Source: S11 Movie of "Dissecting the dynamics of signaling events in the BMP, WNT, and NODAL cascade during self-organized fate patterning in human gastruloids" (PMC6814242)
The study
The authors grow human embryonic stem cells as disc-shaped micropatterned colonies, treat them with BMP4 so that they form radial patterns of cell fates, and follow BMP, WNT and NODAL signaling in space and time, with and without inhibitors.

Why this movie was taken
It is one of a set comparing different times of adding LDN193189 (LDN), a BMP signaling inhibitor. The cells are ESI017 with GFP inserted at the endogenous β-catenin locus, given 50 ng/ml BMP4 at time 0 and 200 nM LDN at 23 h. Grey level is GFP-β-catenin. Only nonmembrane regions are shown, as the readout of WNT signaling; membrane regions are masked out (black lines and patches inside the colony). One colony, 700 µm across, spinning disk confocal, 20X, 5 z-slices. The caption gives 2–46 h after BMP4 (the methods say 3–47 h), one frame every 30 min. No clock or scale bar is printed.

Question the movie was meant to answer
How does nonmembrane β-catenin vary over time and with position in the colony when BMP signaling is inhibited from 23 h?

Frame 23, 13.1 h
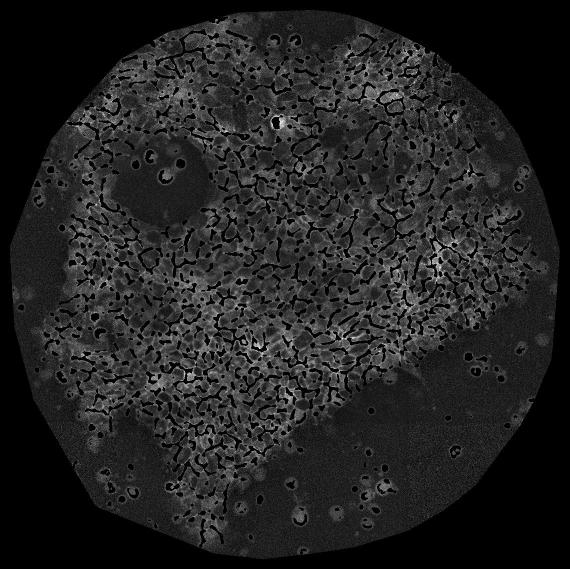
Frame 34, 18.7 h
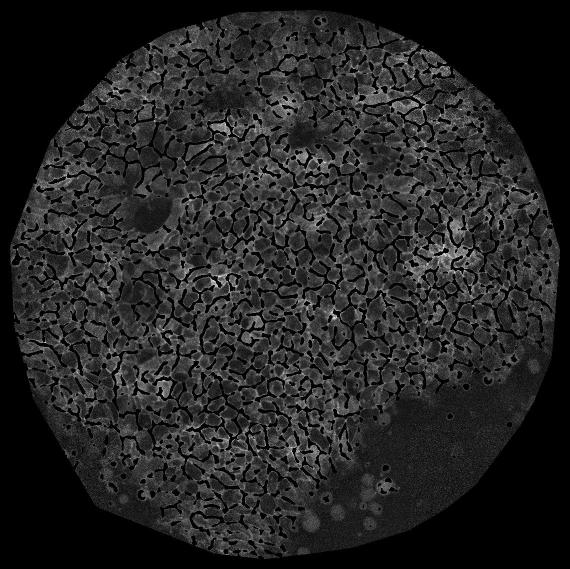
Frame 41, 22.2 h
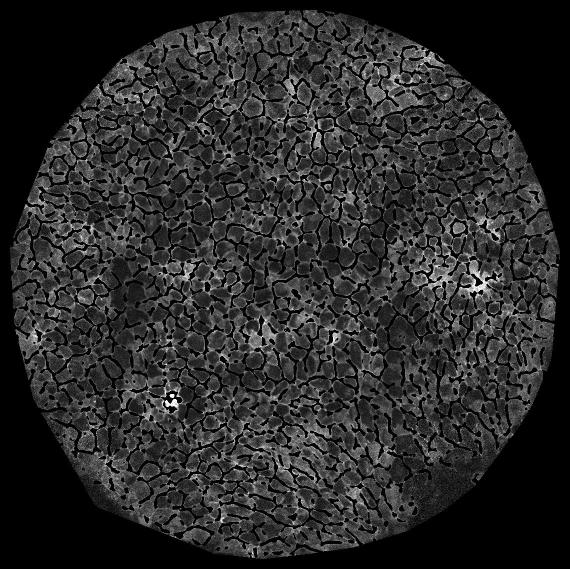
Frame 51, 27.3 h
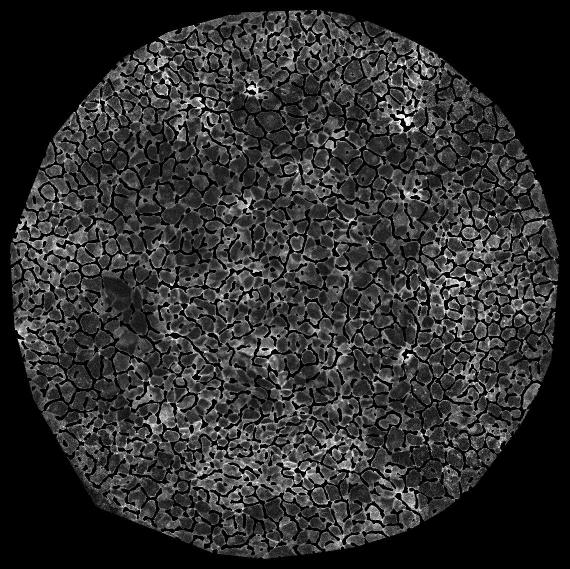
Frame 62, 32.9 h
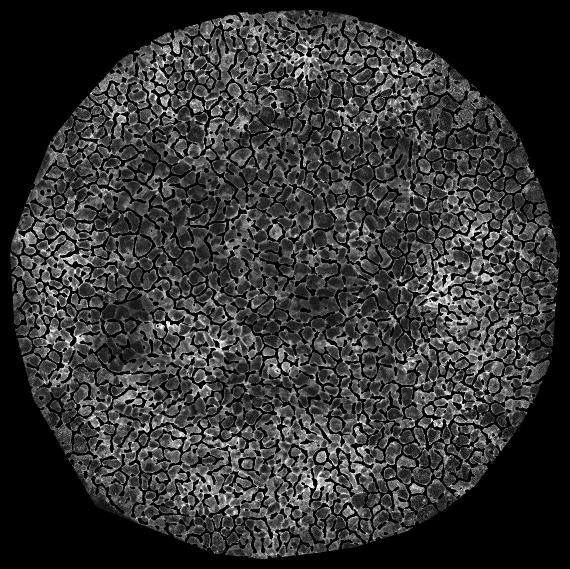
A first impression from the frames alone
Mechanical history of the sheet foreshadows which sectors of the β-catenin ring appear first. When the sheet retracts, its long straight lower-right margin is held between an attached right flank and a tongue of cells at the bottom (10.6-16.7 h). The right flank is already a bright patch at 10.6-13.1 h, stays near the same place through 18-26 h, and becomes the strongest early ring sector at 27-33 h. The bottom, where the tongue broadened, is the other early bright sector. The bared region between them is the last to brighten. The ring may thus be built on a mechanical prepattern rather than on distance from the edge alone. Published work on human embryonic stem cell colonies reports that tissue tension can promote β-catenin release from junctions and mesoderm specification, so sectors anchored under tension could respond to WNT more strongly. Crowding and unmasked junctional signal are serious alternatives, and this is one colony.

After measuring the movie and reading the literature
Ring starts unevenly, even without sheet retraction
In this stem-cell disc the WNT-signal ring appears early on the right and bottom and late where the sheet had pulled away, but discs that barely pulled away start just as unevenly, and brightness goes with how tightly cells are packed at that moment.

The key tests of the tension idea, measuring tension or imposing anchors, cannot be run on these movies. What can be tested came out against it.

After Rock-inhibitor withdrawal these colonies contract and respread, as the authors say. Here one large gap opens at lower right, between the right flank and a bottom tongue, and closes at about 21-22 h. The first reader proposed that the held parts become the first sectors of the WNT ring.

In this one colony, part of that is seen. The right flank is above average from 6-8 h (1.07) to 27-33 h (1.20). The refilled corner is dim to 33 h (0.89). But the bottom is not bright while it is an anchor (0.94-0.99 at 10.5-16.7 h), and rises only at 22-24 h. One gap sector is last of all (38.9 h), its equally bared neighbour is not (32.3 h). Two sectors that were hardly bared are dimmer and almost as late (36.4 h), and two other early sectors lie outside the story.

Across colonies the rule fails. Bare time predicts a dim early ring clearly in 1 of 4 retracting colonies (S9, rho -0.95, where the gap is still closing and LDN was present from 0 h), weakly in S10 (-0.49), and not in this movie (0.00) or the control (+0.18). Two colonies with almost no retraction have rings as uneven as this one: sector CV 0.113 and 0.101, against 0.113. So retraction is not needed for patchy onset.

At 27-33 h, brightness goes with close packing in 6 of 6 colonies (sector rho -0.60 to -0.89), and freshly covered ground carries larger, dimmer cells. This is an association only. The cell-size proxy shares the image with the signal, and packing at 22-24 h predicts later brightness in just 3 of 6 colonies, weakly in this one (-0.33). Packing could follow signalling. Interior pixels give the same sectors, so leftover membrane is not the whole answer. A modest early-to-late memory also remains after correction (partial rho about 0.3 here), and its cause is untested.

The source paper plots WNT only by radius, though its images show scalloped rings. FATE-MAP, with the same readout, already reports that density shapes the WNT wave. Another study finds contractility suppresses mesoderm, opposite to the proposal. What is left as new is small: patchy onset by sector, not requiring retraction, in these six colonies.

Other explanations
(a) Mechanical prepattern from anchored sectors (about 5%). For: right flank attached and bright, gap dim to 33 h, residual early-late memory. Against: unevenness equal in 2 of 2 almost unretracted colonies; the map correlation with the later ring is r 0.38 at 6-8 h, when about 10% is bare and before the straight margin, and 0.41 at 10.5-13 h; bottom tongue not bright while anchored; 30-45° and 195-210°, barely bared, are the dimmest; in S12 the attached top (90-135°) is below average (0.89-0.97). Needs tension mapping or imposed anchors; not run.

(b) Delay from late re-covering as the main cause (about 15%). For: S9, last-filled side last (bare v onset rho 0.65; 97% of dimmest ring samples on ground bare at least 4 h). Against: onset rho 0.02 in main and -0.01 in S12; S9 had LDN at 0 h, so its brightening is not the normal ring.

(c) Projection or unmasked junctional signal as sole cause (about 10%). For: packing link in 6 of 6. Against: interior pixels agree. Not separable here.

(d) WNT first, packing second, or unknown local differences (about 10%). For: earlier packing predicts weakly in 3 of 6.

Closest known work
Nearest: PMC13065977 (FATE-MAP; passages opened): 2D human gastruloids with nonmembrane β-catenin live imaging; cell density alters the WNT wave and mesoderm position. Same readout and factor. What is left here: sectors within a colony, and that uneven onset does not need retraction (6 colonies).

PMC6814242 (source; passages and ten figures opened): same movies, contraction and edge-first ring; no sector analysis.

PMC12713756 (preprint; passages opened): seeding density shifts the time window for WNT-induced mesoderm; no retraction or sectors.

PMC13108843 (passages opened): contractility suppresses mesoderm; lower tension means less junctional and more nuclear β-catenin, opposite in sign to the proposal. It cites Przybyla 2016 and Muncie 2020 for the tension-promoting view; neither was opened (guessed id unavailable).

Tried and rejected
Bare time as predictor of ring brightness or onset: null in main and control; the same measure finds the obvious S9 case (-0.95). Retraction as a requirement: rejected with S14 and S15. Junction-only artefact: interior pixels agree. Density as an earlier cause: only 3 of 6 at 22-24 h, so I withdraw the stronger density claim of my first draft. First polar-map run was empty, rerun.

Limits: S14 and S15 are another imaging set with masks slightly larger than the tissue on one side, which could add to their sector CV; circular-shift nulls are coarse (24 sectors, minimum p about 0.04); spatial autocorrelation remains; bare detection gives small false patches at 2 h; patches are places, not tracked cells.

